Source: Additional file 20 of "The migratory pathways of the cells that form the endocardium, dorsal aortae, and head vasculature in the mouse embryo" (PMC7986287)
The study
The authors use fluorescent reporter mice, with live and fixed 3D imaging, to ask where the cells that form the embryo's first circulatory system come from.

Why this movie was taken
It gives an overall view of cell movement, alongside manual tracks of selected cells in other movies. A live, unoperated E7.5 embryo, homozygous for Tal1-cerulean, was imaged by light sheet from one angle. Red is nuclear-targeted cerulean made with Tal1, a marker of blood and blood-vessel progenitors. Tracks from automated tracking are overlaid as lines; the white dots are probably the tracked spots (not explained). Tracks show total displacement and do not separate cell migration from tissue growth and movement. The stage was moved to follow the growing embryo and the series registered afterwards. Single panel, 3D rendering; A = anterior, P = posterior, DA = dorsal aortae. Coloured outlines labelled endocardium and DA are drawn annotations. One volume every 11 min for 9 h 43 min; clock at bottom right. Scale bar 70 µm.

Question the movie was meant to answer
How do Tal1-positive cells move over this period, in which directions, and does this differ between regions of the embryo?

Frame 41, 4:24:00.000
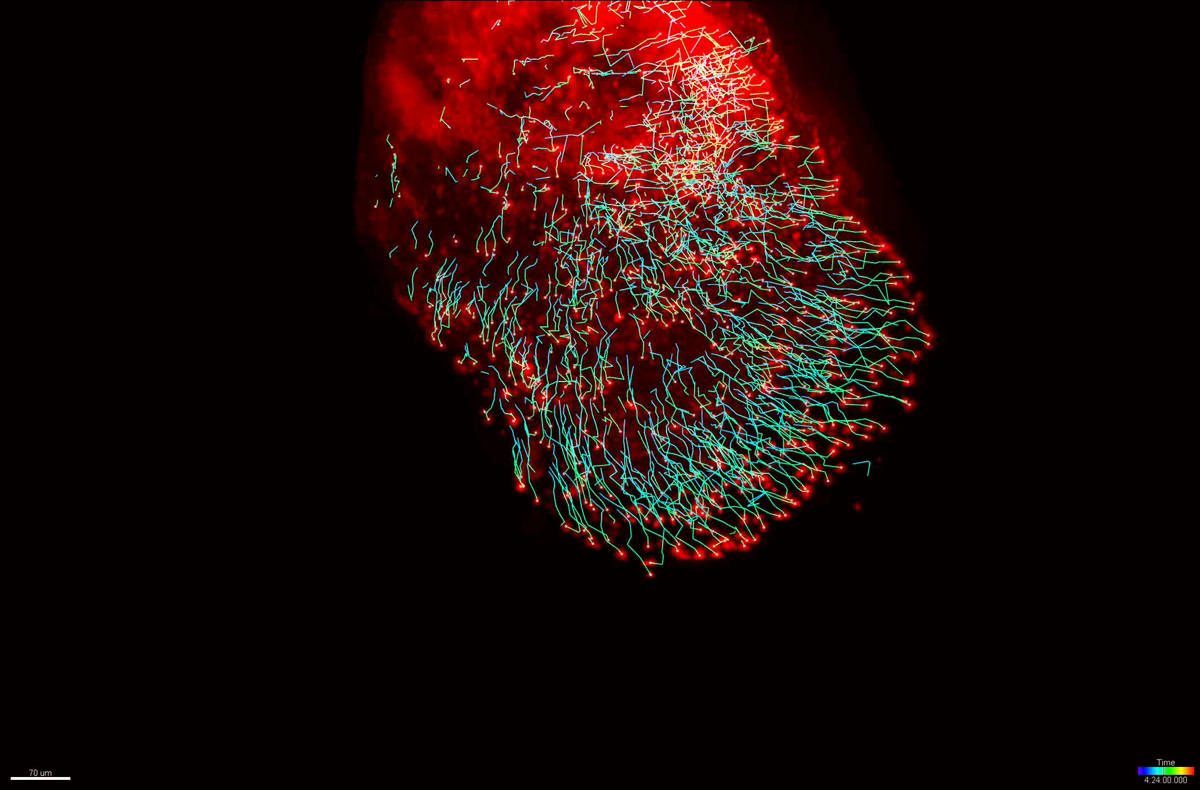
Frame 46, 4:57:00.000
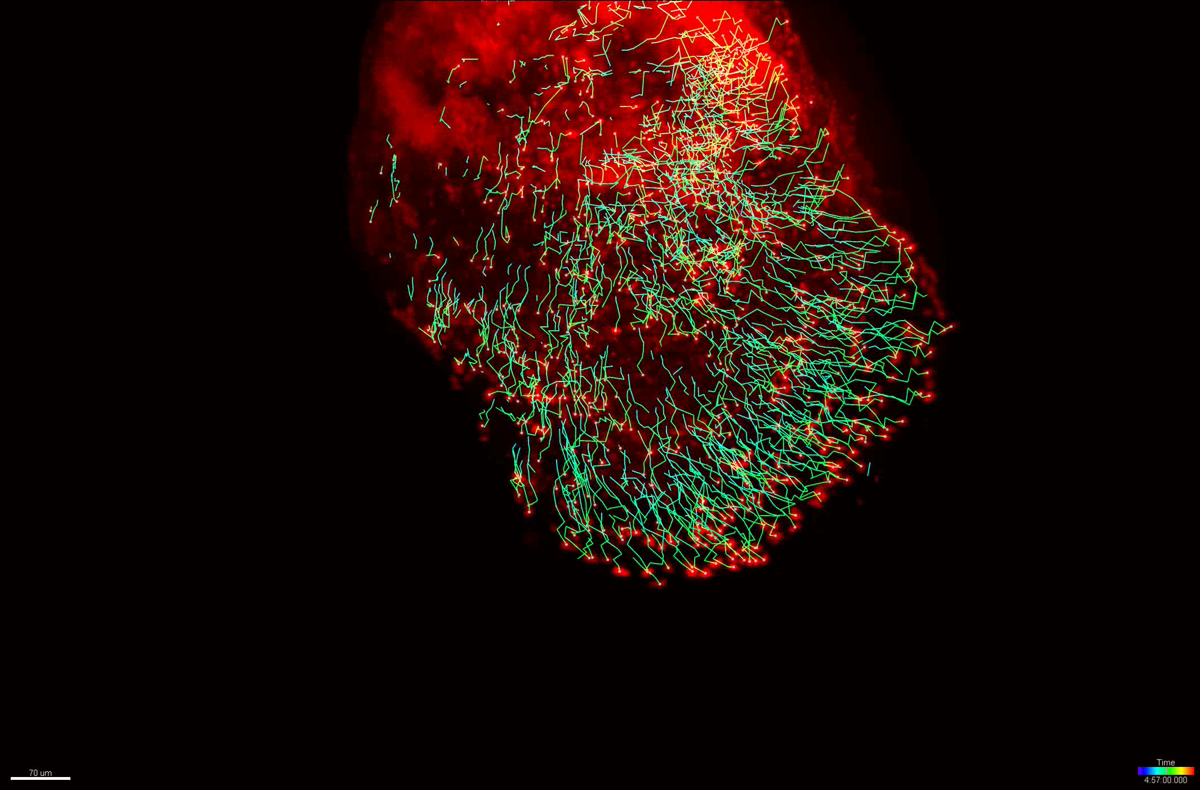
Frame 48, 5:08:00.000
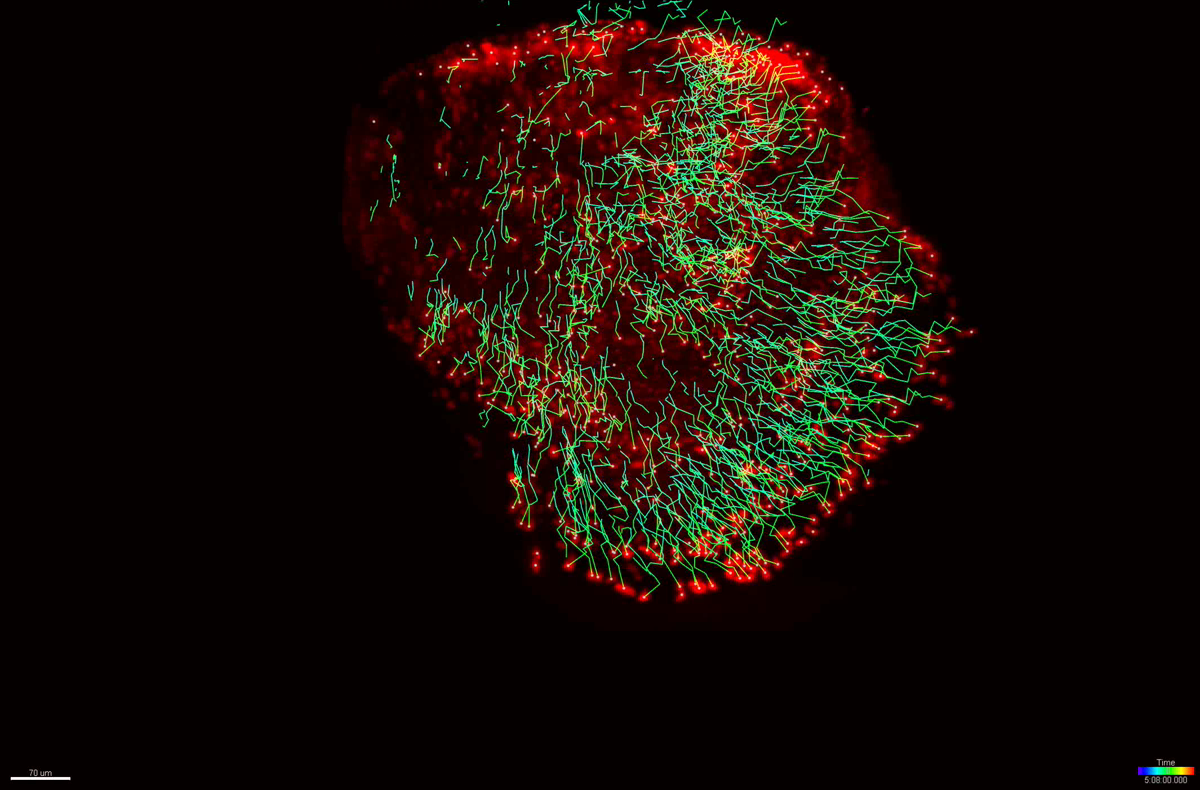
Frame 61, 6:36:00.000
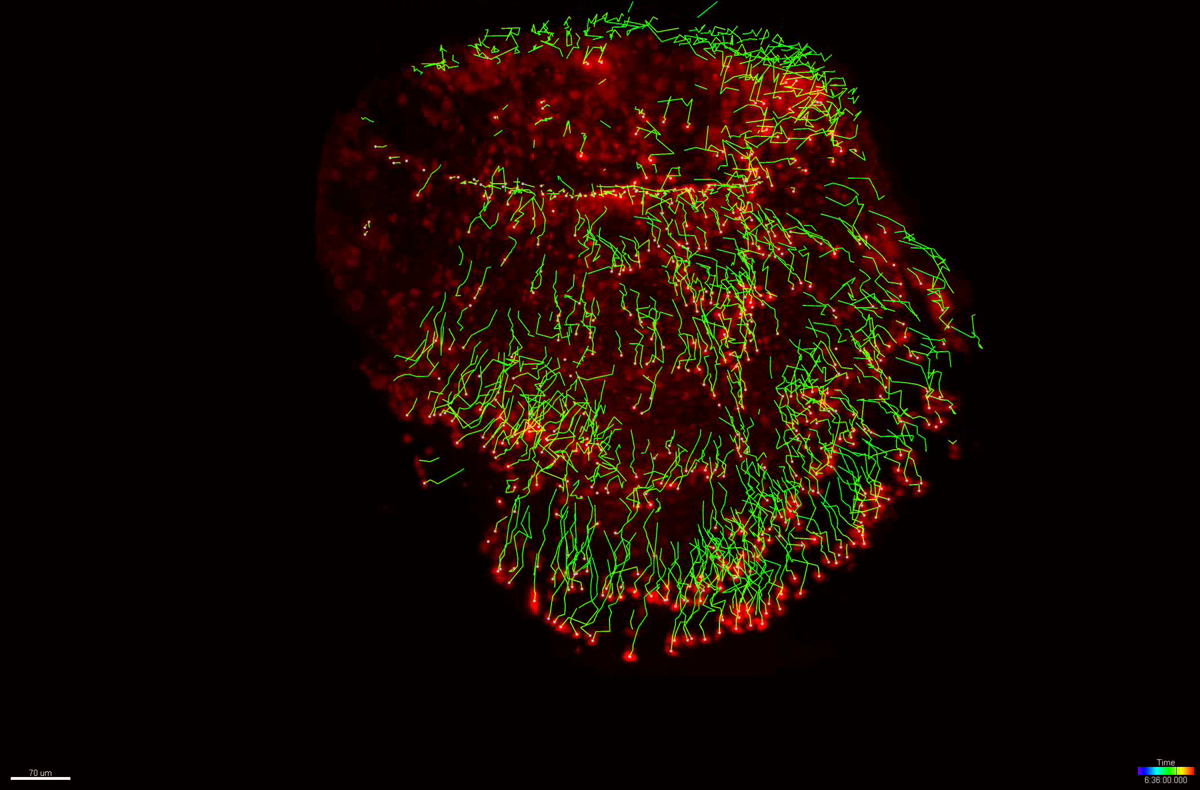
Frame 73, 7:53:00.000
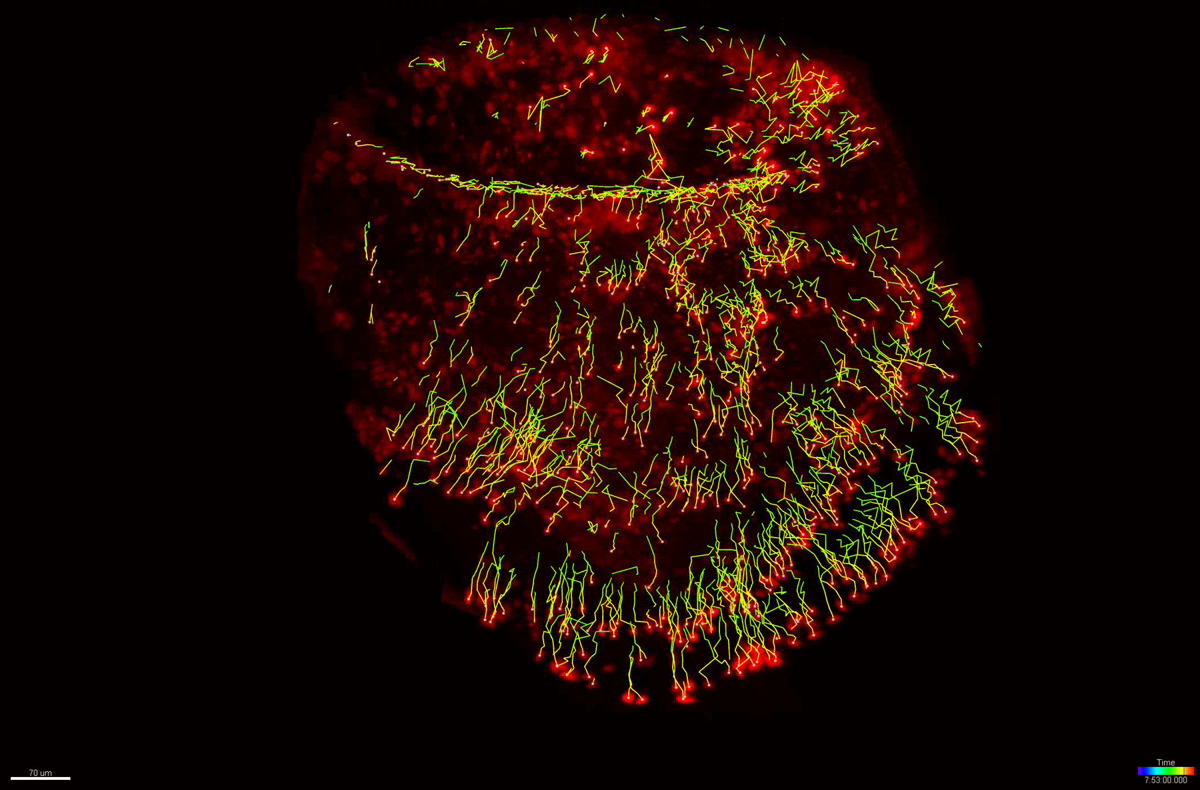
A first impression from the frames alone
The endocardial-aortic gap seems to open at the anterior edge first, hours before the central gap. Seen: the anterior-distal border is smooth up to about 2:56. A notch is present by 4:24, and a nucleus-poor strip then separates inner arc and rim from about frame 61, widening to the end. Inference: the two vascular territories may come from one continuous Tal1-positive field that splits from its anterior edge, by growth of intervening Tal1-poor tissue, by cells sorting out of it, or by local loss of Tal1. The notes describe the notch and the gap but not their order as one process. A separate posterior strip may open independently, which limits the single-process reading.

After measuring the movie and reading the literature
Gap between forming heart and aorta cells
A gap does open between the cells that will line the heart and those that will form the aorta, as the source paper already describes, but cleaner views of the same embryo do not support it starting at the front edge hours before the middle.

At the start Tal1-positive nuclei cover the side of the embryo without a break. Ten hours later an anterior group, labelled endocardium, and a distal rim, labelled dorsal aorta, lie either side of a nucleus-poor strip. The first reader saw a dent at the anterior edge by 4:24 and a central strip only later, and proposed a split running inward from that edge.

Three tests would settle this: 3D sections, a second tissue label, and a regional timing that does not depend on how sectors are drawn. The first two cannot be done on these movies. The third I ran, and it was not decisive.

Dent and late strip are both visible in the main rendering. But lines and dots fill the strip between 3 and 6 hours, and display brightness drops at frames 48 and 58. Additional file 17 shows the same embryo with few tracks and can be put on the same clock. There a dark window is enclosed between rim and inner arc from about 3:18-3:51, while nuclei line the anterior edge and the outline stays smooth past 4:24. So the centre is not hours behind the dent.

Timing by sector is weaker than one setting suggested. Over 36 settings the anterior-edge sector was last, tied for last or never dark in 32, though it may include flank where no gap is expected. The next sector cleared after its distal neighbour in 24, and after all others in only 18. An opening that begins somewhat anteriorly is therefore possible.

In front view, file 19 has a concavity at time zero. In the second embryo, file 21, flank windows lie beside an anterior arch that stays joined until late, but a window is present from its first frame, so its onset was missed. Brightfield images of other embryos at E7.75 show an anterior indentation. I infer that the dent is the anterior pocket in profile, separate from the window.

What makes the gap is untested by me. The authors' tracks and two divisions with diverging daughters support departure of cells. Growth of Tal1-poor tissue and loss of Tal1 remain open.

The paper reports that the Tal1-free gap widens, calls it an avascular zone, shows it in Fig. 3A and describes cells leaving it. The gap was found in 4 of 4 other live movies, from 2 embryos; edge-first order in 0 of 3. Only regional order is absent from the paper, and I could not establish it. Interest is low.

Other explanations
Split from the anterior edge inward (reader's claim). For: dent seen before strip in main movie; sectors near the anterior-distal side clear early in many settings, and -60/-40 is not later than all others in 18 of 36. Against: edge sector last or never in 32 of 36 (with the caveat above); file 17 outline smooth with an enclosed window; arch joined in second embryo. 0.2.
Projection or display artefact, with no real gap. For: brightness steps and overlays. Against: gap in 4 of 4 other live movies, 2 embryos. 0.03.
Groups in different layers from the start. For: paper says aortae pass under the endocardium. Against: manual 3D tracks cross from yolk-sac border to aortae. Not tested here. 0.12 as main cause.
Cause of the gap: departure of cells is the authors' evidence (tracks; daughters of a division going opposite ways, two divisions reported), not measured by me. Growth of Tal1-poor tissue and local loss of Tal1 are untested.

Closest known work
Nearest: PMC7986287 (source; opened in parts): same embryo, same gap, its widening and cells leaving to either side. Left as new: only regional timing, which I could not establish.
PMC5400512 (opened in passages): Nkx2.5-lineage hemogenic angioblasts from outside the cardiac crescent contribute to endocardium and dorsal aorta in chick and mouse; shared source is alike, no gap-opening order in passages read.
Source's ref. 16 (Sema3E, lateral-plate avascular regions): known only from the source's sentence; not found in two searches, not read.
PMC2939056 and PMC12170898: search openings only, not opened.

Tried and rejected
White-dot maps in the main movie: crowded by track tails. Sector profiles in the main movie: noisy, many masked pixels. Hull notch depth: unstable in the main movie. Shortest-bridge analysis in file 17: depends on chosen hole and seeds. My first claim that the near-edge sector clears late at all thresholds: withdrawn, 24 of 36 against the adjoining sector and 18 of 36 against all. Also withdrawn: that this sector 'refills', seen with one setting only. Four literature searches: nothing closer than the source.

